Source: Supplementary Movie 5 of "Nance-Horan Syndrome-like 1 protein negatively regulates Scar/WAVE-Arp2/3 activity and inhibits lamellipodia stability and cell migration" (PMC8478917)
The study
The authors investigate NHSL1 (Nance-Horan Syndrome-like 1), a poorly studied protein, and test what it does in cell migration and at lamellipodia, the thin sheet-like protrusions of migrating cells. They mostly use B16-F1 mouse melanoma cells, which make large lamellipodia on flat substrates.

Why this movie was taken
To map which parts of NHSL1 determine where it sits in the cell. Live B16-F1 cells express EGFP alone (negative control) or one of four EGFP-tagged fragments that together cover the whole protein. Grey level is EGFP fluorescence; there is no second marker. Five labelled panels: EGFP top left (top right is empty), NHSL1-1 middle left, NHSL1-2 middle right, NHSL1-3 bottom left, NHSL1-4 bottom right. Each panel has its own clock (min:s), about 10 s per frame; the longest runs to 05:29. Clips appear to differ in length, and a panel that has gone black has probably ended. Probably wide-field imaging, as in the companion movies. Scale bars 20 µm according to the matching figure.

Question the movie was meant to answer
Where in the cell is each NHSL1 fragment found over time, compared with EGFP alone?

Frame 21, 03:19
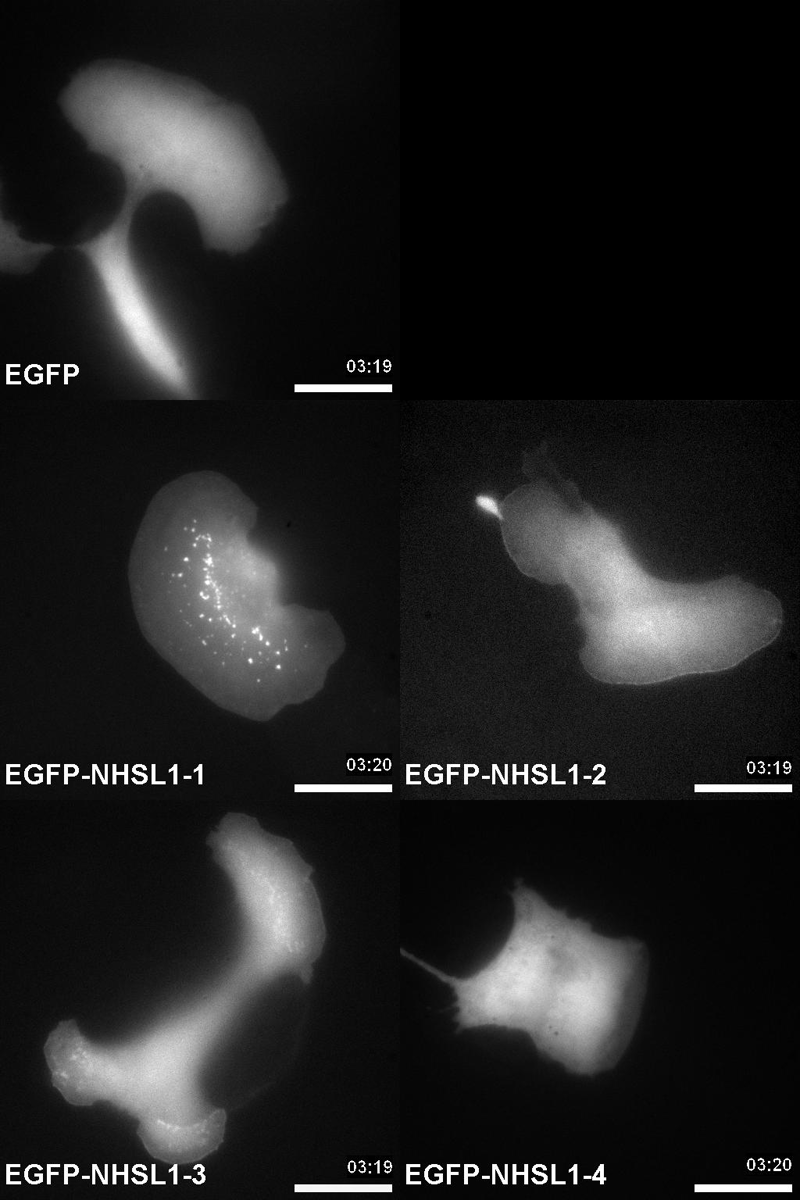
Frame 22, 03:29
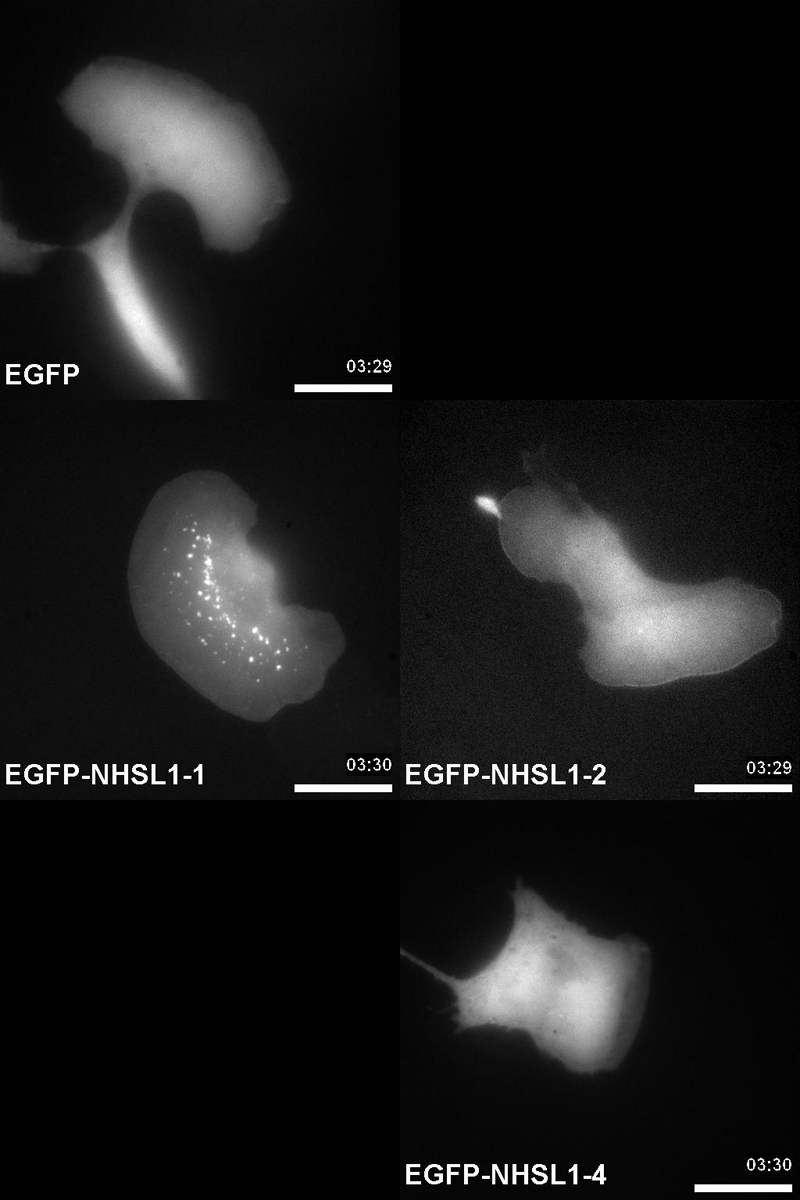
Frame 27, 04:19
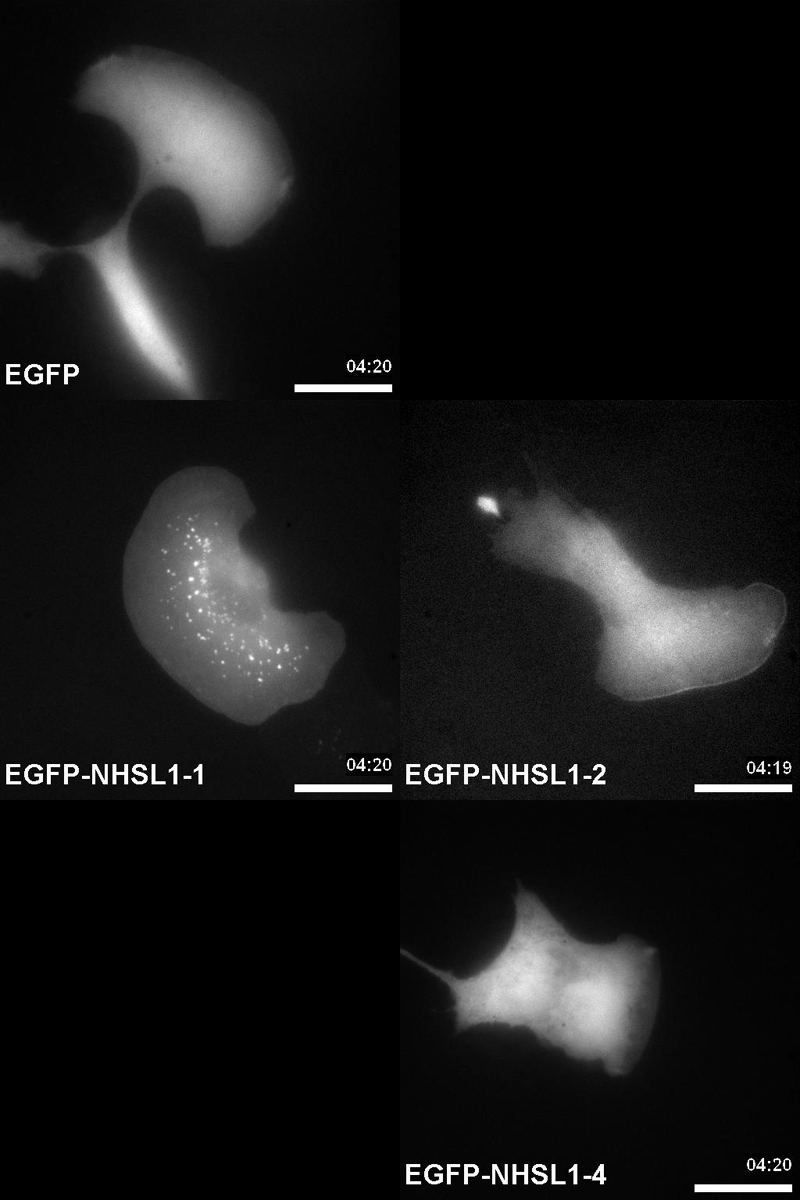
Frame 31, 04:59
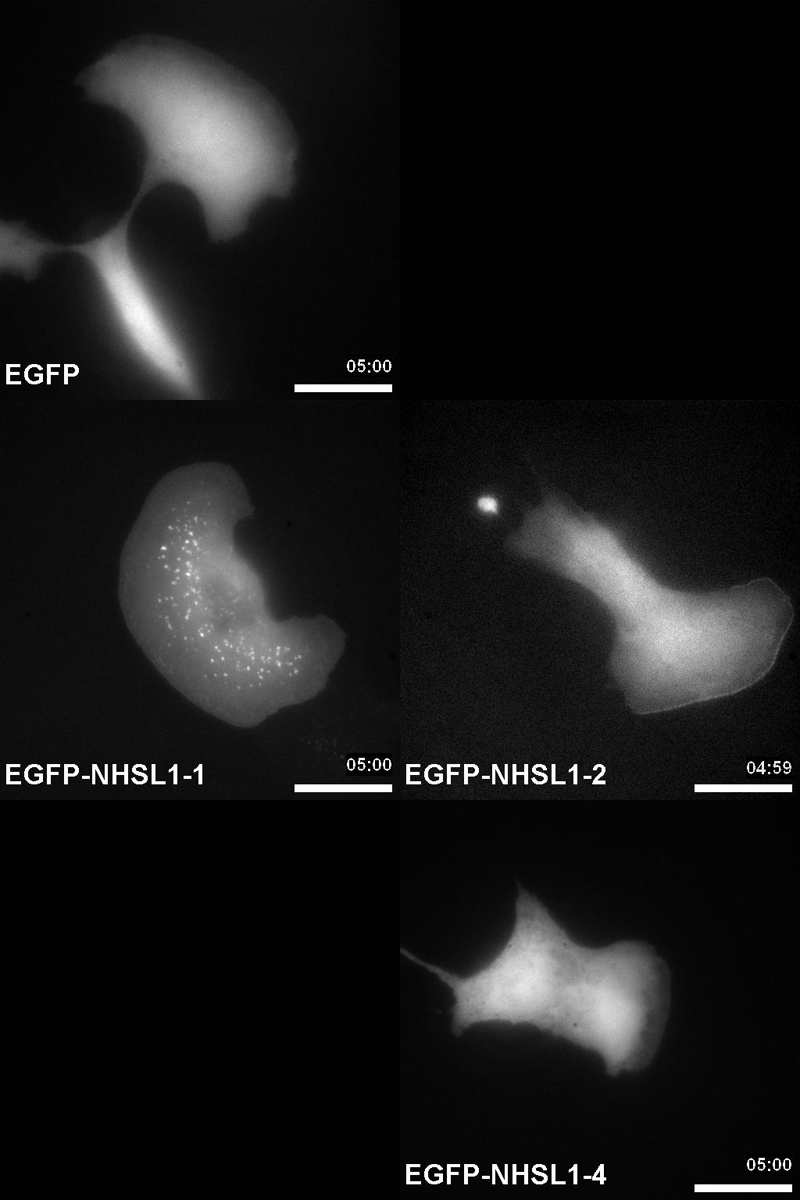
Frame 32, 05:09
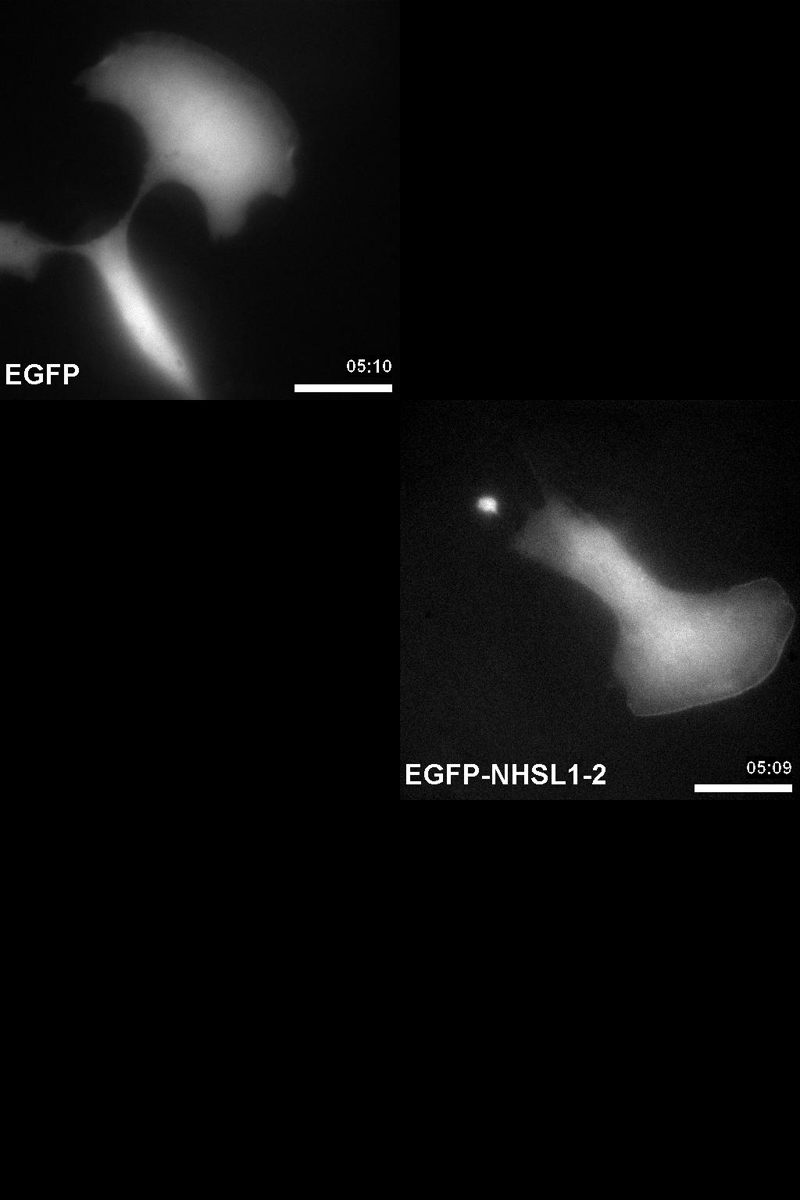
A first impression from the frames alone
NHSL1-2 leaves the edge before the margin retracts. Seen: the thin line fades at about 03:59-04:09, as the advance stalls and while the outline is still fairly smooth. The margin then turns ragged and draws in from about 04:19, while the opposite lobe of the same cell stays lined. Inference: the fragment follows the active state of the front (a Rac or Scar/WAVE-type state) and may predict collapse, rather than binding plasma membrane generally. Caveats: one event, 10 s sampling, and bleaching, thinning or defocus could hide a weak line. The lined opposite lobe argues against bleaching alone.

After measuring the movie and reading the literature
NHSL1 edge line fades around edge turnaround
In one mouse melanoma cell, the bright line that an NHSL1 fragment forms along one front weakens for about half a minute while that front still advances and is gone when it pulls back, but with one collapse, uneven repeats and no membrane marker it is unproven that the protein itself leaves first.

The proposal is that fragment 2 of NHSL1 leaves a cell front before that front retracts. The decisive test, fragment 2 imaged with a membrane or volume marker, does not exist in this paper. The nearest substitute, full-length NHSL1 with cytoplasmic mScarlet in Movie 2, gave a mixed answer.

In the upper lobe of the NHSL1-2 cell the fading is real. Line contrast is +2 to +4 grey levels in frames 15-21, about zero at frames 22-23 and negative from frame 24, while the median margin still advances until frame 24 and its edge stays sharp until frame 25. Rays about to advance again show the same drop. The opposite lobe shows no decline, so bleaching or global focus does not explain it. The fade starts about 30 s earlier than the first reader said, during advance. But this is one collapse in one cell, beside debris that the lobe touches, and the sheet itself dims. Of two retractions examined in this cell, the second, a notch at the right, draws in with a bright folded edge. Contrast near zero also occurs where margins keep advancing, so it is a poor predictor.

For full-length NHSL1, line contrast clearly falls ahead of the tip in 1 of 3 movies measured. In Movie 2 it goes from +7.4 to -3.7 in seven rays, six from one sweep, while mScarlet contrast is flat. Yet the raw edge signal falls by about 30% in both colours, and their ratio stays near 3 until one frame before the tip, then drops to 2.3 and 1.7 (mScarlet bleaching uncorrected). Normalised in this way, NHSL1 is lost at turnaround rather than before it. In Movie 6 a few rays show NHSL1 and Abi1 falling together; in Movie 1 the loss comes mainly in the tip frame. Movie 3 shows no NHSL1 line on a retracted margin, where Lpd puncta remain.

The safe reading is that the NHSL1 line belongs to protruding edges and disappears around turnaround, with its contrast sometimes weakening earlier. A link to Rac is untested here: fragment 2 is pulled down with active Rac, and Rac1-GTP falls during protrusion in other cells (PMC8942371).

The paper and its authors' reply already say that NHSL1 marks protruding edges. A referee expected arrival to predict retraction. I see no sign of arrival before retraction in the measured collapses, but a loss that leads is not established. Two-colour imaging at 1-2 s over many collapses would decide.

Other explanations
1. Thinning of the advancing sheet before collapse, with NHSL1 lost only at turnaround: about 35%. For: inner signal falls in the left lobe (42 to 30); in Movie 2 mScarlet falls at the edge (13.1 to 8.9) and inside (22.3 to 16.8) between 7 and 1 frames before the tip, and edge NHSL1 falls by the same share (38.2 to 26.7). Against: inner NHSL1 stays flat there (30.8 to 30.4), so the line does weaken against its own sheet; part of the mScarlet fall may be bleaching, not measured.

2. Sideways mixing from a travelling retraction: about 10%. Against: narrow rays and the neighbour filter keep the drop. May inflate the last 5-10 s.

3. Local lifting where the lobe touches the bright debris: about 10%. Edge blur appears only from f26, but contact could have triggered this collapse.

4. Bleaching or noise alone: under 5%. Background decays 52 to 16 grey levels, yet the opposite lobe keeps its line.

5. General membrane or fold signal: explains the bright notch; cannot be excluded without a membrane marker.

The shares of rivals 1 to 4 concern the early fade; they overlap and need not sum to one.

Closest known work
Nearest: PMC8478917 (source; passages read) with its peer review file: NHSL1 only at protruding edges, active Rac binds fragment 2. Left as new: only the order of line weakening and retraction, in one fragment-2 collapse and unevenly for full-length NHSL1.

PMC8942371 (passages read): Rac1-GTP falls after protrusion onset to a nadir at maximal protrusion velocity, before slowing. Same: decline during advance. Differs: Rac1 sensor 1-2 um behind the edge; NHSL1 and WAVE not analysed.

PMC10272187 (passages read): NHSL1 in the WAVE Shell Complex at the B16-F1 lamellipodial edge, with FRAP. Differs: no timing against retraction in the passages read.

PMC10724141 (abstract only): Rac activity coupled to protrusion, Rho to retraction. No NHSL1 in the abstract.

PMC7407199 (abstract only): WAVE complex needed for lamellipodia. No NHSL1 timing in the abstract.

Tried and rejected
A first untracked edge detector failed because of halo and debris and was replaced by tracking. Extrapolating an inner baseline was unstable once the edge step became small. Whole-cell contours followed the halo. In the right notch and the EGFP panel some rays lost the edge, so the notch is judged by eye and the EGFP panel is not a control. First event lists for Movies 1 and 6 included badly tracked rays and were filtered; the Movie 2 list was the same in both. Rays at 188-197 deg lie close to the debris and were dropped. My first claim that the Movie 2 filler shows no matching change was too strong: its line contrast is flat, but its edge signal falls by the same share as that of NHSL1, so the claim was narrowed.

